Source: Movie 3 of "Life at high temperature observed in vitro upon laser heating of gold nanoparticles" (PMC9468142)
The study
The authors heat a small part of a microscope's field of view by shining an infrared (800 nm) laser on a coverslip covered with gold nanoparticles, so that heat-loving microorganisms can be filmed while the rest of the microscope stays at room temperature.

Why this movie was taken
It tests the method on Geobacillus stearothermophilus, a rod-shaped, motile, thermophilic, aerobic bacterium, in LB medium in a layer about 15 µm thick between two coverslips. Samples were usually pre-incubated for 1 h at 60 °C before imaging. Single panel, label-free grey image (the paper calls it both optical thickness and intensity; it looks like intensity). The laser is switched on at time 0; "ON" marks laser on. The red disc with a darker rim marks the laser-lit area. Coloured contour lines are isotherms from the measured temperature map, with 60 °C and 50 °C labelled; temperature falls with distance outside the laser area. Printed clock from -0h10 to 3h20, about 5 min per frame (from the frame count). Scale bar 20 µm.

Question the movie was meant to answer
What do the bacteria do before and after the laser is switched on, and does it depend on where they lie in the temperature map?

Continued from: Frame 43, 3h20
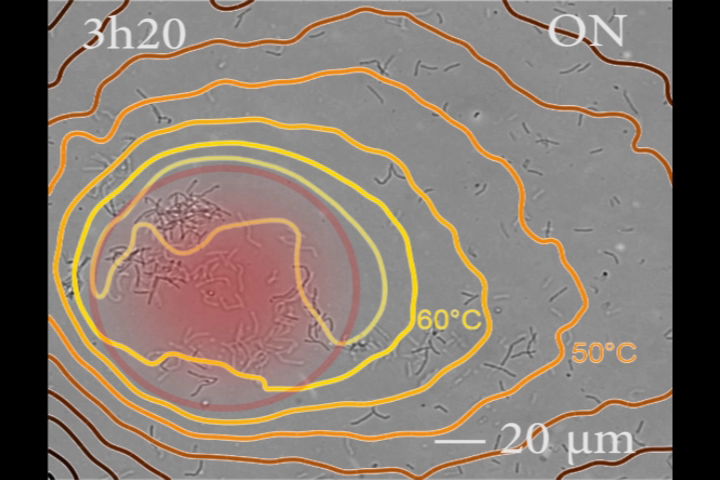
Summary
Geobacillus stearothermophilus needs heat to run its respiration and wall synthesis fast enough to grow. Before heating, free rods moved or turned between frames, but anchored cells did not elongate. After the laser came on at 0h00, one anchored rod in the laser-lit area lengthened from about 12 to 17 µm and kinked by 0h30. It had become a crossed cluster by 0h55, a mesh about 19 µm wide by 1h55, and a colony about 38 µm wide by 3h10-3h20. Other hot cells formed a T-shaped colony, buckled filaments and winding central chains. Partly stuck sisters probably elongated, hinged at septa and slid past one another, although no septa were visible. Meanwhile, many rods left the liquid between 60 and 50 °C by 0h30. Cells piled into a clump at the laser disc's rim by 2h25. A crowd of free rods appeared around and beyond 50 °C from about 2h20, peaked at 2h45-2h50, travelled slowly along that contour and had largely thinned by 3h10.

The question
For growth the answer is clear and graded. Anchored cells did not visibly grow before heating (-0h10 to 0h00). Afterward, single filaments doubled in length in roughly 35-40 minutes inside the laser area at 60-65 °C, in about 45 minutes at 55-60 °C (8 to 20 µm by 1h20) and in over two hours just inside 55 °C. A branched group at 50-55 °C gained only about 45% in over three hours, and most anchored rods near or beyond 50 °C changed little. Two of the growing rods, at 60-65 °C and just above 55 °C, lay outside the laser disc, so warmth, not direct light, is the likeliest cause.

The movie does not settle motility: free rods moved before and after heating, and five-minute steps cannot separate swimming from Brownian motion, drift or flow. In a faster companion movie of similar rods from the same study, winding individual tracks appear only after the laser comes on, which favours swimming revived by heat.

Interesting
The crowd of free rods shifted along the 50 °C contour by only about 15 µm in ten minutes, while the upper part of the liquid just outside 60 °C stayed sparse. Hot colonies may shed daughters that gather in a preferred oxygen or temperature band; flow could look the same. I am confident of the wave, not its cause. Fast filming with tracer beads and non-motile mutants would separate these.

Cells did not restart together. The founder of the crossed cluster lengthened from the first minutes, the filament at 55-60 °C held its length until about 0h25, and two other rods at 60-65 °C until about 0h50. Cells may differ in damage, dormancy or local temperature. Confidence is moderate, from few cells; viability dyes and single-cell tracking would test it.

Even isolated hot filaments grew more slowly than the fastest Geobacillus cultures, which can double in about 20 minutes (PMC10689506). Oxygen shortage in the thin layer, strain differences or the medium could limit them. Confidence is moderate; an oxygen sensor and varied layer thickness would help.

